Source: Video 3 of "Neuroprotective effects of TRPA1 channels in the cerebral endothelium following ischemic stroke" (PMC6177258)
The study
The authors made mice carrying a genetically encoded calcium sensor in endothelial cells, and used arteries and whole animals to test what the TRPA1 channel does in brain arteries during low oxygen and stroke.

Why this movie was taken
It is part of the first description of the new Tek:Gcamp6f mouse, here in an artery from skeletal muscle rather than brain. GCaMP6f, driven by endothelial Tek-cre, gets brighter when calcium rises. The artery was cut open lengthwise and pinned flat with the endothelium facing up, in warm (37°C) saline with normal oxygen (21% O2). No EGTA-AM (calcium chelator) or CPA (blocks refilling of internal calcium stores) was present, and the caption lists no agonist. Single greyscale panel, widefield fluorescence, 60x objective. A clock runs from 00:00 to 00:59, apparently min:s; its units are not stated. No scale bar; the paper's general imaging field was 512 x 512 pixels at 0.27 µm per pixel.

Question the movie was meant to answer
Can calcium activity be seen with this sensor in the endothelium of this artery, and if so, where, when and in what form?

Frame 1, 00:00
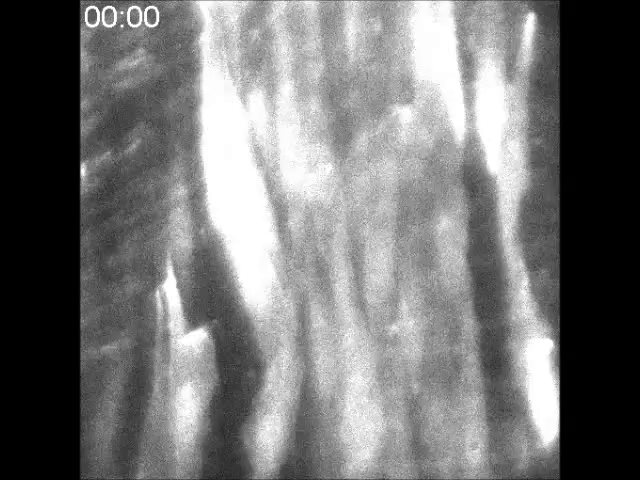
The endothelium, the single cell layer lining this skeletal muscle artery, lies face up, its narrow, tapering cells parallel as they usually are along the axis of flow. In endothelium generally, calcium enters through plasma membrane channels, including TRP channels, or leaves the endoplasmic reticulum through IP3 receptors. Brief local rises or cell-wide waves can then activate nitric oxide synthase and the calcium-activated potassium channels IK and SK, which relax the underlying smooth muscle. With calcium outside and stores able to refill, both sources remain available here, so the recording asks whether cells signal without added agonist, and at what scale.

At the start the cells differ sharply. Most show moderate, grainy GCaMP6f fluorescence, consistent with low resting calcium, while a few are saturated along much of their length. Those few may hold high calcium, either mid-signal or because cutting and pinning injured them, or may simply carry more sensor; one frame cannot separate these, and saturation would hide further rises. Dark strips between cells are probably cells with little calcium or sensor, or gaps in the layer. Faint oblique streaks beside the sheet perhaps mark exposed deeper wall. Small bright spots within dimmer cells could be local calcium events, but only their behaviour over time will tell.

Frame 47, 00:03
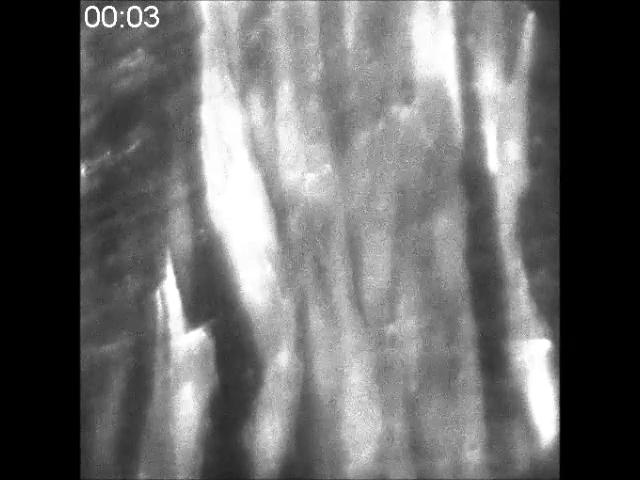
At least one endothelial cell is clearing a calcium rise, while two others start small, local ones. The slender saturated cell beside the dark strip loses most of its signal over about three seconds, keeping a bright core only toward its tapered end. Its steep drop suggests SERCA and plasma membrane pumps are removing calcium faster than it enters, so this cell was probably mid-signal at the start. The whole sheet also dims slightly, probably from photobleaching, so the smaller losses in the other bright cells are ambiguous; saturation may also hide changes in the largest.

Around 00:02 a compact spot lights up at the end of a cell below the largest bright cell, then weakens by 00:03. Another appears in the cell next to the fading one and persists. Such confined rises fit brief opening of a few channels, either IP3 receptors or membrane channels; the movie cannot say which. The bright spots seen earlier in dimmer cells stay put and only dim, so they are probably not calcium events.

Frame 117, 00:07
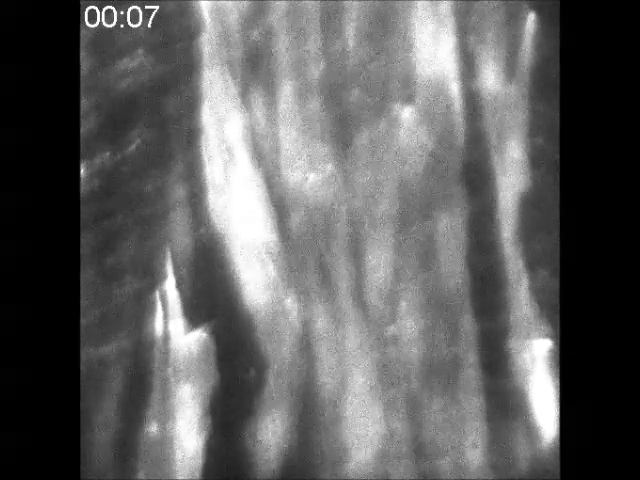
One fading cell finishes clearing calcium while others begin new local rises, so the endothelium is signalling cell by cell rather than as one wave. The slender cell beside the dark strip loses its last bright core by about 00:06. The largest bright cell drops out of saturation at its ends, but it loses no larger a share of its signal than the cells around it, about a tenth or less. Sheet-wide bleaching therefore explains that change, and this cell need not be clearing calcium.

One earlier reading needs correcting: a stationary spot I discounted, at the end of a mid-sheet cell, brightens from about 00:05, and by 00:07 the signal extends into adjoining cytoplasm. This fits a recurring release or entry site whose calcium spreads by diffusion, perhaps helped by IP3 receptors, without filling the cell.

Two adjoining cells at the sheet's torn-looking edge also become active. A broad, blunt-ended cell, which seems to carry the bright pointed process there, brightens from the lower margin up into its body from about 00:06. The narrow cell on its outer side then brightens at its tip, with a second spot farther along what is probably the same cell. Nearby damage could contribute.

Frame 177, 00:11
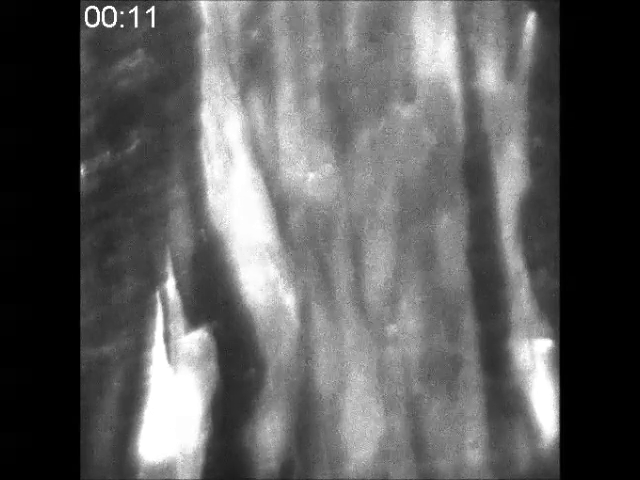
The narrow cell at the torn edge turns its local tip signal into a calcium wave that travels down the cell. The saturated front advances through the whole interval, at about 6 µm/s at first and about 12 µm/s after 00:10, covering roughly 36 µm if the paper's pixel size applies. Diffusion from the tip alone should slow with distance, so each stretch is probably triggering the next, most likely through calcium-sensitive IP3 receptors. Entry at a damaged tip could have started it. The second spot fades before the front arrives, so it did not seed the wave.

The blunt-ended neighbour's mid-body is already near saturation by about 00:08, while the front is still well short of it, so the neighbour's rise began without this wave. A larger rise spreads through the neighbour from about 00:11, within about a second of the front passing alongside. The wave may have triggered it, but overlap and glare cannot yet be excluded.

Elsewhere, events stay local. The mid-sheet site clears by about 00:09, and another cell flashes from about 00:09 for roughly a second and a half. The lower end of the largest bright cell and the cell just below it also gain signal briefly, while its upper part only dims with the rest of the sheet.

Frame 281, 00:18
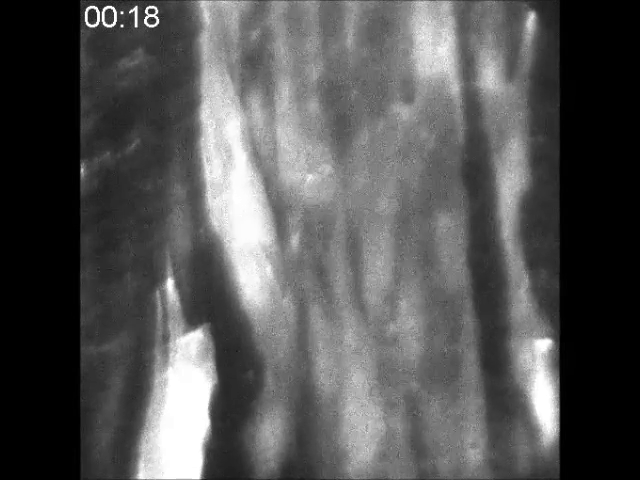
The calcium wave runs out of view by about 00:12, and the narrow cell then recovers in the order it was activated. Its tip dims first, from about 00:13–00:14, and by 00:18 much of its visible length has dropped out of saturation. Clearance by SERCA and plasma membrane pumps probably now exceeds release; IP3 receptors inhibited by high calcium may help end it. This recovery argues against a large, sustained leak through a damaged tip, though not against brief entry there.

The blunt-ended neighbour stays saturated after the narrow cell alongside has dimmed, so glare cannot be the whole explanation. Its blunt upper end brightens until about 00:16, opposite to the wave's direction, while its pointed process, bright since the start, dims. Spread from the narrow cell is possible, but the neighbour was active before the wave arrived, so it may have had its own source. How endothelial cells pass such signals is unsettled: carbenoxolone, a gap-junction blocker, stopped the response of cells next to a wound [PMC13738708, abstract], whereas IP3-evoked waves in intact arteries did not depend on gap junctions [PMC12243451].

The rise at the largest bright cell's lower end fades, so it was transient. Beside that cell, a compact spot appears at 00:18, probably another local event.

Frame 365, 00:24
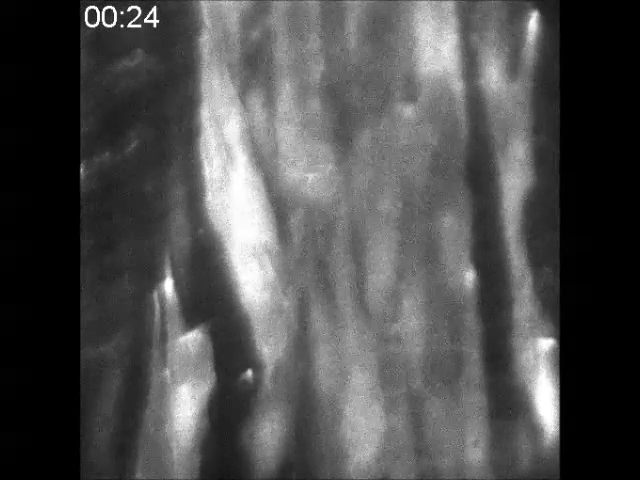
A new calcium wave runs along the outer lower edge of the largest bright cell, bordering the nearer dark strip. It starts at about 00:19 and covers roughly 45 µm by about 00:22, at about 13 µm/s if the paper's pixel size applies. That speed, kept over this distance, favours regenerative release over diffusion. Most of the cell's width does not change with it, so the wave probably travels in a slender overlapping cell or process, though saturation could hide a response farther in. A faint point inside the dark strip brightens abruptly as the front arrives, at about 00:22, so the strip holds at least a sensor-bearing process and is not simply empty.

The blunt-ended cell clears its calcium, fastest at about 00:19–00:21, both toward its upper end and farther down. A saturated oval persists mid-cell before fading by 00:24. This is probably the nuclear region, where calcium clears late or thicker cytoplasm holds more sensor. Its outline now separates from the narrow cell's, supporting two cells. From about 00:22 its pointed process brightens again near the tip, while the narrow cell's tip beside it stays dim.

Local signalling continues: the spot beside the largest bright cell fades by about 00:21, and a site at the edge of the other dark strip flickers near 00:19–00:20, then flashes brighter at 00:24. Across the sheet, the pointed end of another cell steps up near 00:23.

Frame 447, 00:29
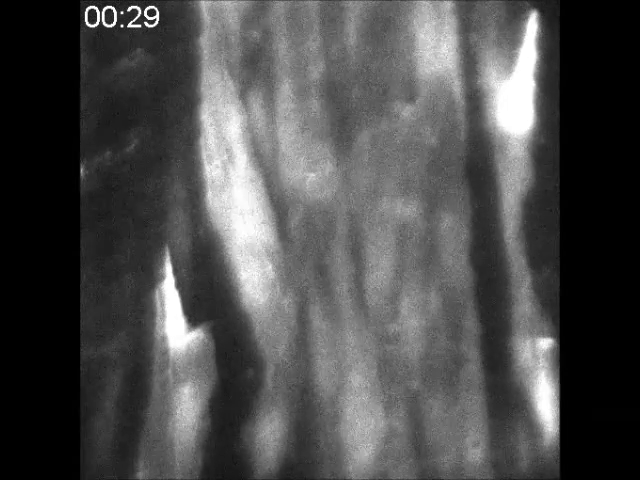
The blunt-ended cell's pointed process fills with calcium, while the narrow cell beside it, which carried the first torn-edge wave, is only slightly brighter, perhaps from glare. The signal grows from near the process tip from about 00:25–00:26 and its saturated front reaches the blunt end by 00:29. It advances at about 4 µm/s at first, then slows, as diffusion from a local source or weak release would do. The process runs into the blunt end without a visible boundary, so it is probably part of that cell. The cell's body keeps dimming, so the rise has not reached it.

Across the sheet, another cell's pointed end, already bright, starts a wave from about 00:27. Its front accelerates into the wider cell, to roughly 10 µm/s at the paper's pixel size, favouring regenerative release over diffusion. The cells between stay mostly quiet, so the two rises probably arise independently. Both begin at tips by exposed edges, where injury may promote calcium entry.

Mid-sheet, one site flashes near 00:27, and a small patch persists from 00:28. The point in the nearer dark strip fades along with the edge wave that lit it, so both were transient.

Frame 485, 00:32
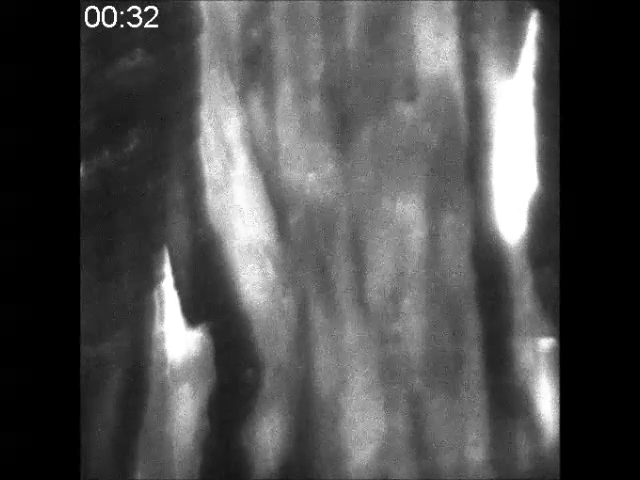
The wave across the sheet keeps regenerating as it sweeps down the wide cell, its saturated front covering roughly another 30 µm at the paper's pixel size. It averages about 12 µm/s but slows in the last second as the cell narrows; that may partly be because thinner cytoplasm saturates less readily. Calcium stays high behind the front, so release or entry still outweighs clearance. The bright patch farther down dims, so the wave has not yet reached it.

In the blunt-ended cell, the rise from the pointed process only crawls, advancing about 3 µm, or just over 1 µm/s. The blunt end brightens too, mainly after about 00:31, as the signal spreads sideways from the base of the process. If the process belongs to this cell, no crossing between cells is needed.

Mid-sheet, the small patch gains a second active spot in the same cell, which flares at about 00:31, weakens and flares again. By 00:32 a diffuse rise joins the two sites, suggesting clustered channels that recruit each other without launching a cell-wide wave.

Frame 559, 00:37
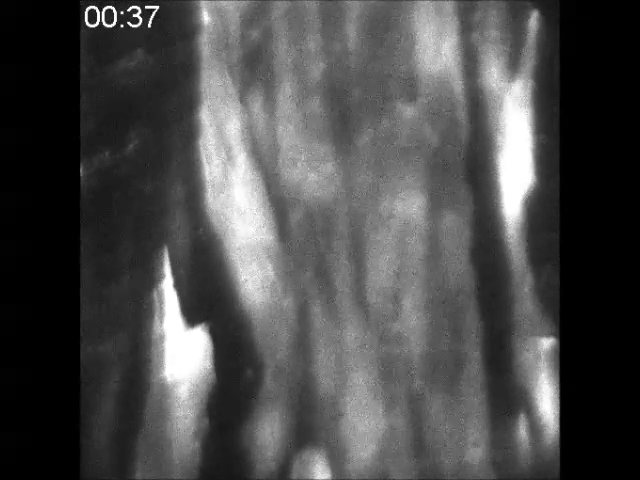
The wave in the wide cell across the sheet loses its ability to regenerate and gives way to recovery. Its front advances only about another 7 µm at the paper's pixel size, stalls in the narrowing cytoplasm around 00:33–00:34, then retreats without visibly joining the bright patch beyond. The tip dims first, and by 00:37 only the broad middle stays saturated. SERCA and plasma membrane pumps probably now outpace release; thicker cytoplasm may keep the middle bright longest.

The rise in the blunt-ended cell still crawls, at only about 1–2 µm/s, but it now saturates the blunt end and the base of the process as one continuous region. This supports a single cell with a pointed process. Slow release, or diffusion from a source near the tip, could explain the crawl.

The active mid-sheet cell builds rather than subsides: its second site flares most strongly at about 00:34–00:35, spreading through nearby cytoplasm, and its first site stays raised to 00:37. Even so, no wave leaves the cell. From about 00:36 a new rise enters at the sheet's lower margin and spreads inward, its origin out of view. A small spot at the upper end of the largest bright cell flashes near 00:37.

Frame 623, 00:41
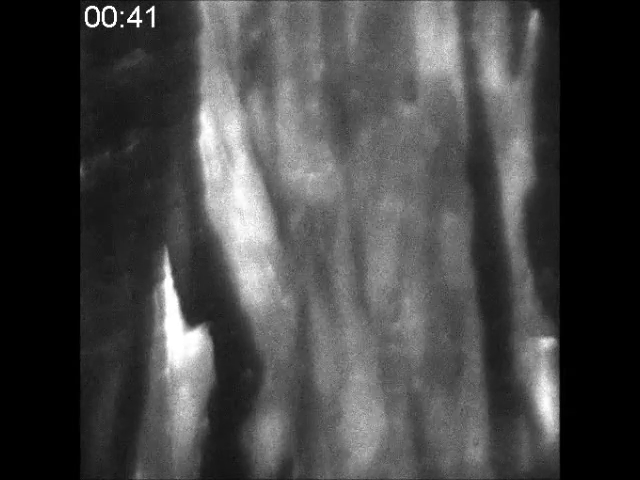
Recovery now dominates as several calcium rises end. The crawling rise in the blunt-ended cell fails: its front stalls by about 00:38 without reaching the cell's body, then retreats toward the pointed tip. The blunt end drops out of saturation by 00:41 while the process stays saturated. The part lit first is thus clearing last, the opposite of the narrow cell's earlier recovery. This suggests continuing entry or release near the tip that no longer triggers cytoplasm farther along. A modest, lasting leak through an injured tip would fit; so would poor clearance there.

The wide cell across the sheet clears its broad middle within about two seconds. The upper part fades first and the bulge last, then both settle toward the level of nearby cells, so its machinery for removing calcium appears intact.

The rise entering at the lower margin advances only about 6 µm further at the paper's pixel size, then fades by about 00:40–00:41. The active mid-sheet cell also clears, mostly between 00:38 and 00:40. Against this trend, a short strip along the upper outer edge of the largest bright cell brightens from about 00:39 and briefly reaches saturation near 00:41, a new local rise.

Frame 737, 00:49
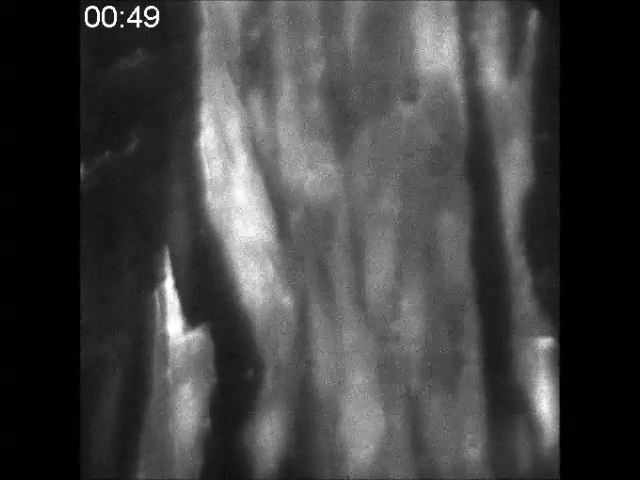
The sheet is now mostly quiet, except that the blunt-ended cell still holds calcium high in its pointed process and launches no new wave. The bright zone shrinks back about 10 µm toward the tip at the paper's pixel size, mostly before about 00:45, then lingers. The wide cell cleared within about two seconds, so this slow ending suggests continued entry or release nearly balanced by removal. It adds support for a small leak through an injured tip, although slow pumping by damaged cytoplasm would look similar.

The blunt end settles below the level of the modestly brighter oval in mid-cell. The persisting signal in the process therefore no longer raises calcium there, perhaps because too little calcium or IP3 diffuses that far, or the stores remain unresponsive. A small spot at this cell's side, level with the oval, flickers from about 00:43, a separate local event.

The strip on the largest bright cell's upper outer edge dims after about 00:42 and flares again near 00:46, so this site is recurrent. By that cell's lower end, a compact spot brightens from about 00:47, probably another local event, perhaps at a site active earlier. It stays confined.

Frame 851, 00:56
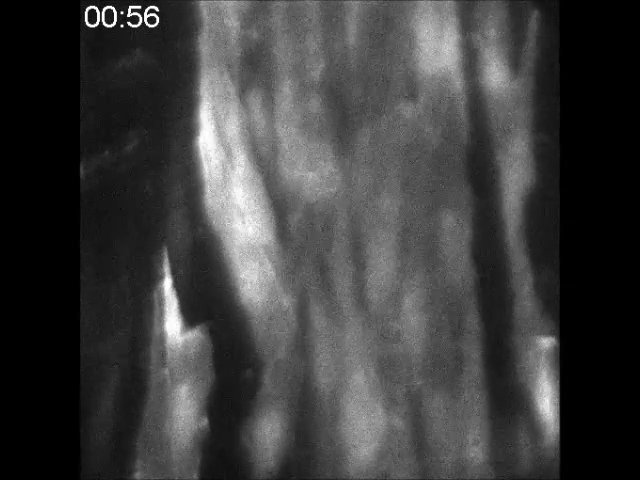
The endothelium stays mostly quiet, with calcium activity confined to parts of individual cells and no new wave. The blunt-ended cell's pointed process remains bright over almost the same length, dimming little more than the sheet as a whole. Entry or release there probably nearly balances removal, as a small leak through an injured tip would predict, although damaged pumps remain possible. The blunt end shows no renewed rise, so this steady source is still too weak to recruit it.

The strip along the largest bright cell's upper outer edge keeps signalling repeatedly: it flares at about 00:49–00:50, dips near 00:52, then rises again from about 00:53 and stays raised to 00:56. Bleaching cannot explain those gains, and the sheet hardly moves, so repeated calcium entry or release is more likely than a shift in position. The compact spot by the cell's lower end stays bright to about 00:53, then is much weaker by 00:56 without spreading. That lifetime of several seconds suggests sustained or repeated channel opening rather than one brief release. Short flashes also appear near the upper end of the slender cell that cleared at the start, at about 00:49–00:50, and at the edge of the other dark strip near 00:51–00:52.

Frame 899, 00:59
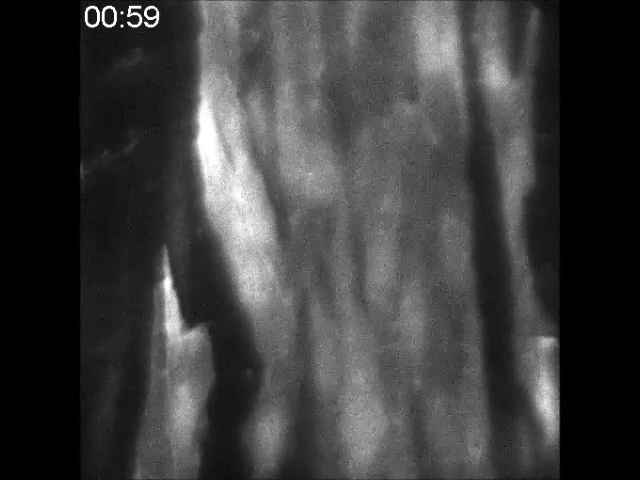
The endothelium ends the recording still signalling locally, as one calcium rise builds and another slowly clears. The strip along the upper outer edge of the largest bright cell strengthens, mainly after about 00:57, until a stretch of nearly 20 µm at the paper's pixel size saturates. A thin dark line now sets the strip apart from the main body, so it may be a slender overlapping cell. The wave at 00:19–00:22 followed the same outer edge farther down, so the two signals could share that cell, although no continuous border is visible. No clear travelling front leaves the strip before the movie ends, though its bright stretch lengthens.

The blunt-ended cell's pointed process now dims while the sheet holds steady, so removal is ahead of entry or release there. The rest of the sheet stays quiet.

Over the minute, this endothelium shows calcium activity with no listed agonist: mostly confined events, plus occasional waves within single cells or processes. Without blockers, their channels remain unidentified.

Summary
Endothelial cells keep resting calcium low by pumping it out or into the endoplasmic reticulum. Brief channel opening raises it locally, and nearby release sites can turn that rise into a wave. A slender cell cleared high calcium by 00:06, while confined spots flickered elsewhere. The largest bright cell mainly dimmed with the sheet, so its brightness may reflect more sensor as well as calcium.

Three waves followed. A narrow cell at the torn edge carried one from about 00:07 to 00:12, at 6 then 12 µm/s at the paper's pixel size. Its blunt-ended neighbour had begun to brighten before the front arrived, then filled; both largely recovered by 00:24. A weaker wave ran about 45 µm along the largest bright cell's outer edge at 00:19–00:22, ending at a point inside a dark strip. Across the sheet, a pointed end launched a third at 00:27 (about 10–12 µm/s), which cleared by 00:41. Meanwhile the blunt-ended cell's pointed process filled from 00:22, crawled into the blunt end, stalled near 00:38 and stayed bright for most of the remainder. A strip on the largest bright cell's edge flared repeatedly from 00:39 and saturated by 00:59.

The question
Yes: the sensor reveals calcium activity in this endothelium, and the movie answers that clearly. Activity takes three forms: confined events lasting one to several seconds or recurring at one site (mid-sheet near 00:05–00:09 and 00:27–00:40), travelling waves (00:07–00:12, 00:19–00:22 and 00:27–00:34), and a sustained local rise (the pointed process). Events are scattered in time and mostly asynchronous. The larger events lie near exposed edges or dark strips; most central cells stay quiet or signal locally.

The movie answers only partly where each signal belongs, because saturation and overlapping cells hide boundaries. It cannot identify channels, separate spontaneous from injury-driven activity, or show how typical this artery is. The paper's mesenteric movie, also without EGTA-AM or CPA, shows long, cell-scale rises as well as spots. Its cerebral movie with both drugs shows mainly fixed spots. That fits store release supporting waves, but the arteries differ.

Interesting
1. The two brightest waves and the sustained rise start at pointed ends by exposed edges. Injury may let calcium enter and trigger release, or these ends may be naturally excitable. The location is clear; the cause is uncertain. Compare pressurised, uncut arteries, add a dye that marks leaky membranes, and remove external calcium.

2. Calcium moves at very different speeds. Waves ran at about 10–13 µm/s, but the rise in the pointed process slowed from about 4 to 1–2 µm/s. Release sites may be denser in one, or the slowing crawl may be mainly diffusion. The difference is fairly secure, the cause speculative. Block IP3 receptors or empty stores with CPA, imaging at lower gain.

3. The blunt-ended cell's large rise came within about a second of the passing wave, which suggests spread between cells, but its earlier activity leaves an independent source open. The route is unsettled too: carbenoxolone, a gap-junction blocker, stopped the response of cells next to a wound [PMC13738708, abstract], while IP3-evoked waves in intact arteries did not depend on gap junctions [PMC12243451]. Label cell borders, uncage IP3 or calcium in one cell, and compare blockers of gap junctions and of ATP or G-protein-coupled receptors.

